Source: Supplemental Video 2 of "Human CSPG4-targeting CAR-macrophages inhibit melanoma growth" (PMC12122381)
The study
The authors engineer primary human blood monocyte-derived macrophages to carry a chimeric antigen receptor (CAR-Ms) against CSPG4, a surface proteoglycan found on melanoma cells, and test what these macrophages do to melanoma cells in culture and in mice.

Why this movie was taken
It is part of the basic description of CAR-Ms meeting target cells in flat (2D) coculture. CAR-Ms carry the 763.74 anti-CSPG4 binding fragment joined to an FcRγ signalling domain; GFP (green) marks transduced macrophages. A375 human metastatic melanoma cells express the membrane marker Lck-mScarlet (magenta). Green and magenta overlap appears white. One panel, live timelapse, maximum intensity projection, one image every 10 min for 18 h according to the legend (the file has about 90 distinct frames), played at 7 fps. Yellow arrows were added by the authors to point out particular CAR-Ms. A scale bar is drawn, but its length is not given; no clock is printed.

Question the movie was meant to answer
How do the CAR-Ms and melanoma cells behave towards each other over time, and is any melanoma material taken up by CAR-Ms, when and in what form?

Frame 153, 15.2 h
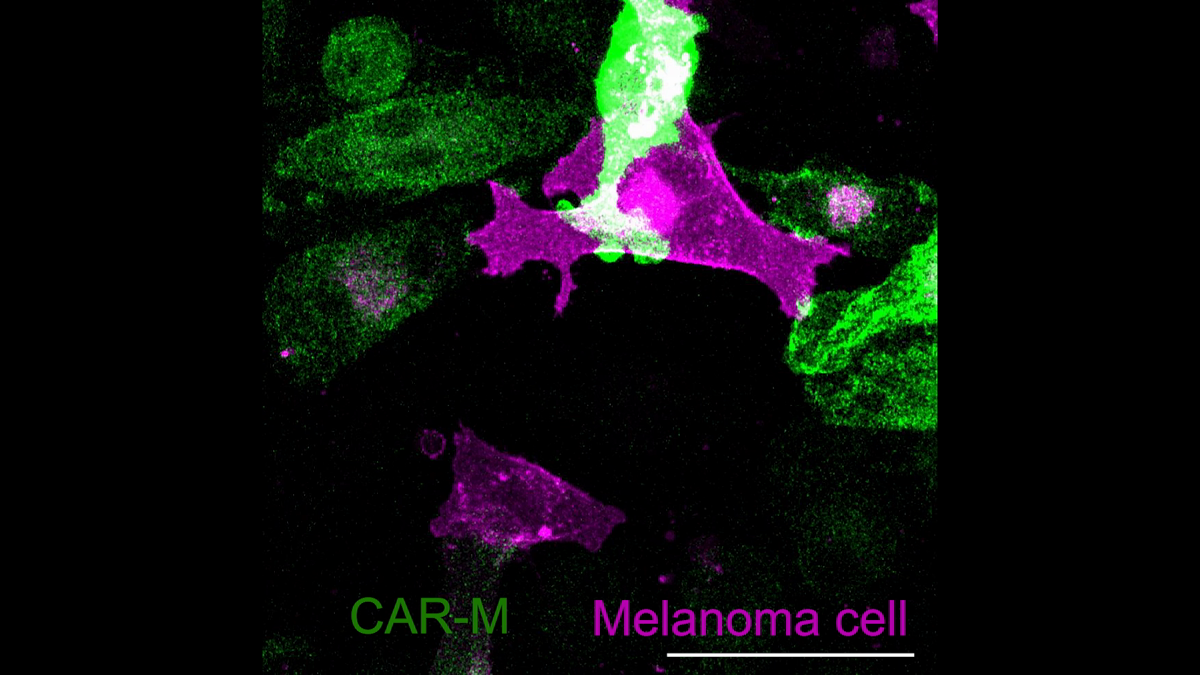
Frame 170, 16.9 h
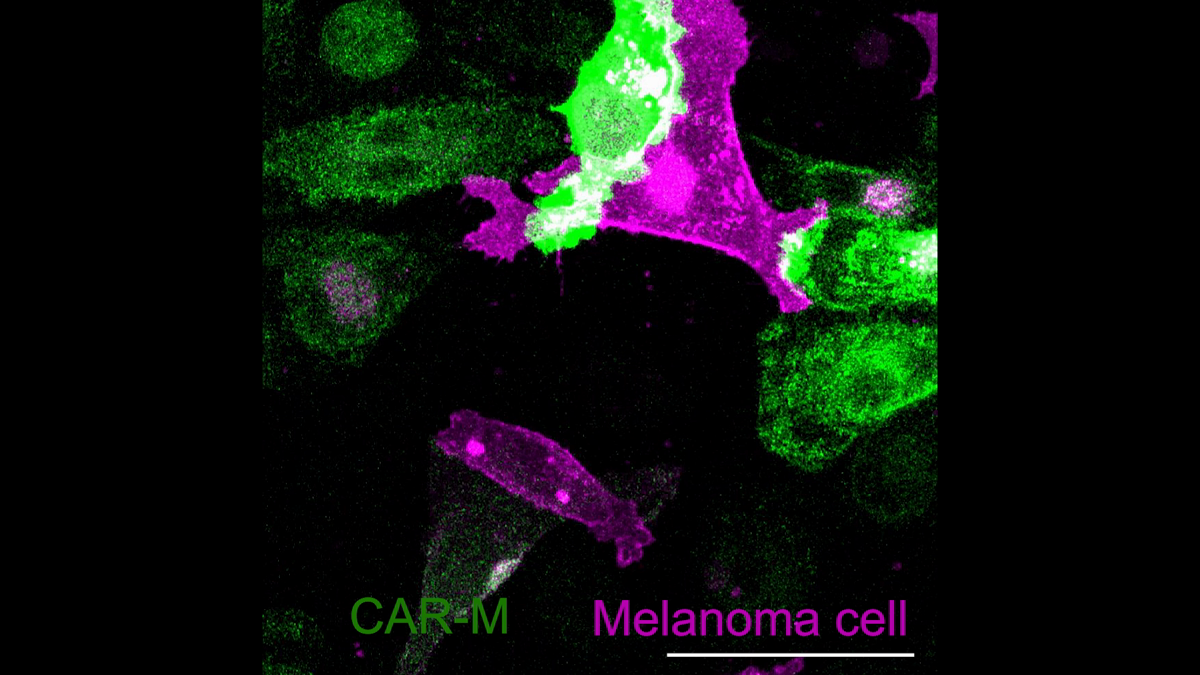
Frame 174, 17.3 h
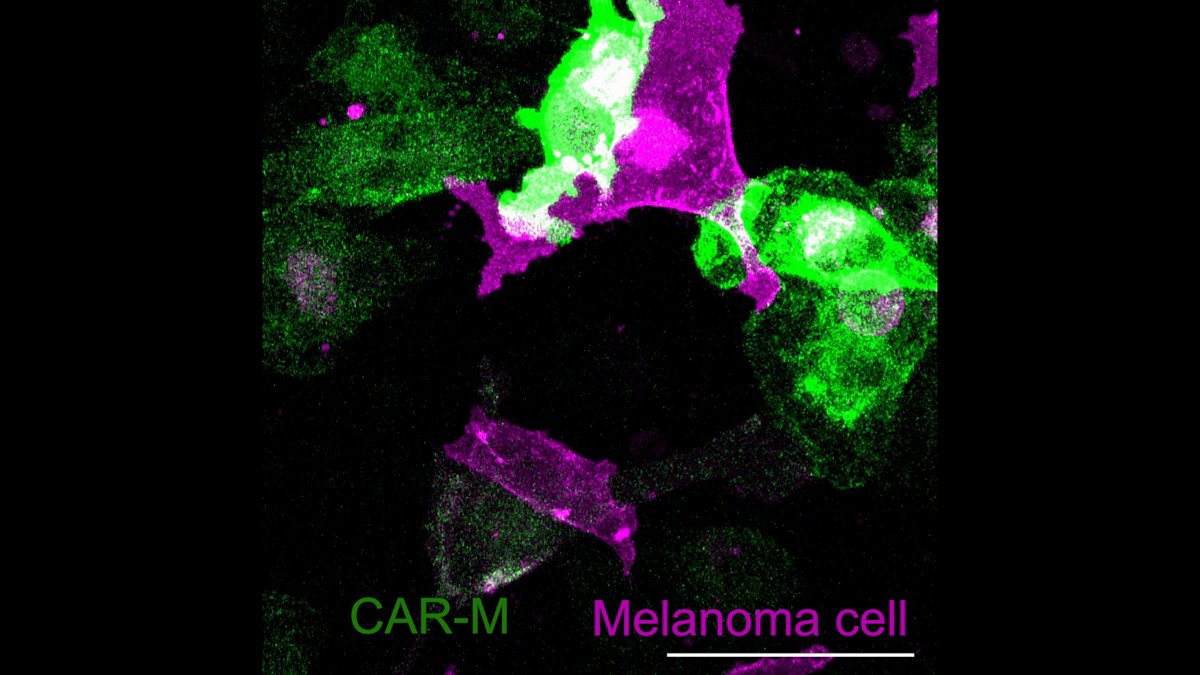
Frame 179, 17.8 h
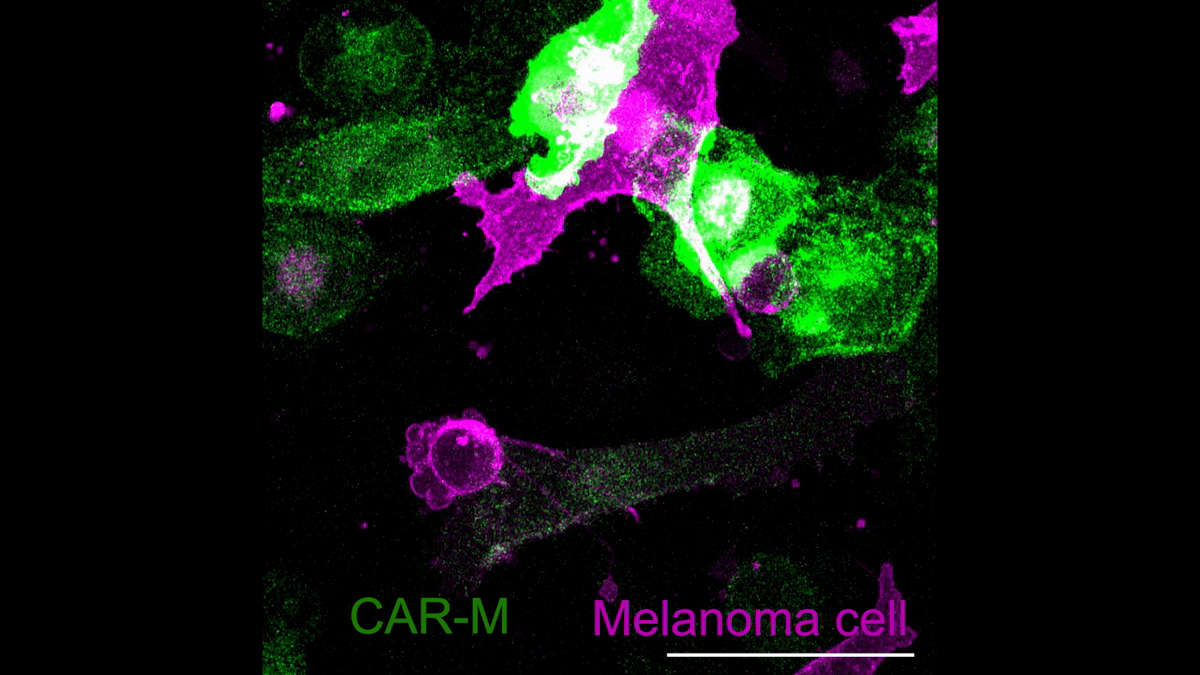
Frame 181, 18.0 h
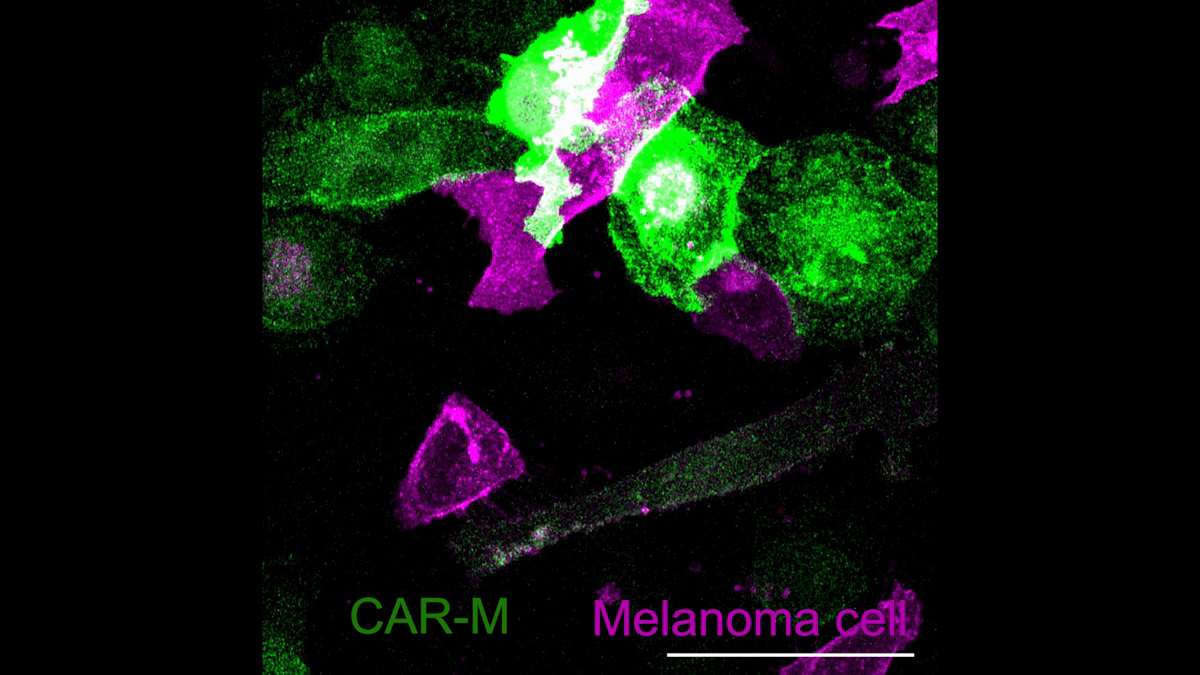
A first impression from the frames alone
A rounded melanoma cell that looks like phagosome cargo re-emerges and spreads. Seen: a sphere with an mScarlet rim and a GFP cap lies within the outlines of two CAR-Ms at 17.3 h. It shifts to their edge by 17.8 h and is a flat, dim melanoma cell with a perinuclear pool at 18.0 h. Inference: either a cell that was only overlapped, or a partial cup or engulfment that failed and released a living cell. A still image at 17.3 h could be scored as whole-cell phagocytosis, so this matters for endpoint assays.

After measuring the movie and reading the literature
Round melanoma cell seems eaten, then spreads out
In one event near the end of one movie, a ball-shaped melanoma cell lies across two engineered macrophages as if it had been swallowed, but it was probably only touched on one side, and it then flattens out as an intact-looking cell.

What cannot be tested comes first. The file is a maximum projection, so whether macrophage membrane closes around the cell is undecidable here. Nor is there a viability or pH marker, and the cell's history before it enters is off-screen. This is one cell, in one event, in one movie; none of the three other movies can repeat it.

The sighting is real. A ball with an mScarlet rim enters from the right edge at frame 171, already round, so earlier than the first reader said. Hour labels are nominal, as only 90 frames are distinct. The ball is 12-13 um wide, daughter-cell size in this field. It shows an off-centre bright pool, puts out a skirt at frame 180, and at 181 a flat cell of about 359 um2 lies there. The testable part of that footprint was mostly dark at 180, so it is very probably the same cell, although its summed red is about a third higher.

Was it inside? Probably not. GFP here is membrane-anchored (Fig. 1b). The bright cap covers 8-14 of 36 rim sectors and stays on one side in all five full-circle frames; the lower-half rim is near its surroundings in frames 174-179 (0.94-1.11). Over the lower macrophage, GFP inside and outside the ball is equal in frames 173-177 (0.97-1.12), while that cell's nucleus gives 0.53-0.65. The ball stays 15-20 um from the bright macrophage's vacuole while crossing the lower one.

Several numbers go the other way: GFP inside falls to 0.78 at 179, the lower rim rises to 1.34 at 180, and local rim peaks lie beyond the cap in frames 176-180. Edge position over dark background may explain the last frames, but I did not test that, and no closed whole-cell phagosome was available to calibrate the tests.

I commit to one-sided contact plus projection overlap, then spreading (75%). A deeper stalled cup gets 15%, full engulfment and expulsion 3%. That the bright macrophage pulled the cell, and why the cell was round, are inferences.

The paper uses the movie for nibbling and reports under 2% whole-cell uptake. I found no mention of this cell, but the stills in Supp. Fig. 3b could not be opened. Its 3d legend measures overlap in projections, where a cell like this could count. The nearest paper opened already says CAR contacts often fail to give whole-cell uptake. What remains is one example and a caution about stills.

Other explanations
1. Deeper partial cup that stalled and let go (about 15%). For: curved GFP cap for about 60 min and local rim peaks beyond it. Against: no steady advance to closure (12, 8, 14, 12, 9 sectors), and the GFP band still touches the flat cell at 181, so release itself is not seen. It grades into the best explanation.
2. Full engulfment then expulsion (about 3%). For: in frames 174-176 the sphere lies wholly within GFP outlines; 0.78 at 179. Against: no continuous lower GFP-CAAX rim, ratios near 1 in 173-177, and it slides right across the lower CAR-M.
3. Flat cell at 181 is a different cell (about 2%). For: summed red differs by a third. Against: testable footprint was mostly dark at 180, the sphere is gone at 181, and position, pool and skirt match.
4. Newborn daughter cell, as the reason for roundness (about 40%; compatible with the best explanation). For: daughter-sized. Against: no similar sister seen, division off-screen, at least 7 round frames versus 3-4 for the two daughters in view.
5. Drift or repeated frames as the cause: not supported. The rest, about 5%, is left for causes not considered.

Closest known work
Nearest: PMC6008046 (opened). FcRgamma CAR phagocytes nibble Raji cells often and eat whole cells rarely (2 per 100 macrophages in 4-8 h); contacts are 'frequently insufficient to trigger whole cell engulfment'. Same: contact without whole-cell uptake. Left as new: only one adherent melanoma cell that looks enclosed in projection and then spreads; not found in the passages read.
PMC12716991 (opened, keyword passages only; abstract): low target tension favours trogocytosis, high tension phagocytosis. No released-cell event in the passages returned.
PMC13079925 (opened): sublethal versus lethal trogocytosis; same theme, different event.
PMC10582093 (opened): cancer cells surviving incomplete digestion form hybrids; not released.
PMC10148074 (not opened): flow uptake protocol, lead only.
That attachment or projection overlap can mimic uptake is established knowledge.

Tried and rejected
Different cell at 181: unlikely, although summed red is not conserved. Drift: rejected. Complete enclosure: displacement test negative in 173-177 but 0.78 at 179; rim test negative as a lower-half median in 173-179, but 1.34 at 180 and with local peaks. The nucleus is a positive control for displacement only. Sister cell: a small dim disc at the right edge in frame 174 is too small and faint to claim. Other movies cannot test it. Seven title/abstract searches showed no report of this exact event; that is a limited search.

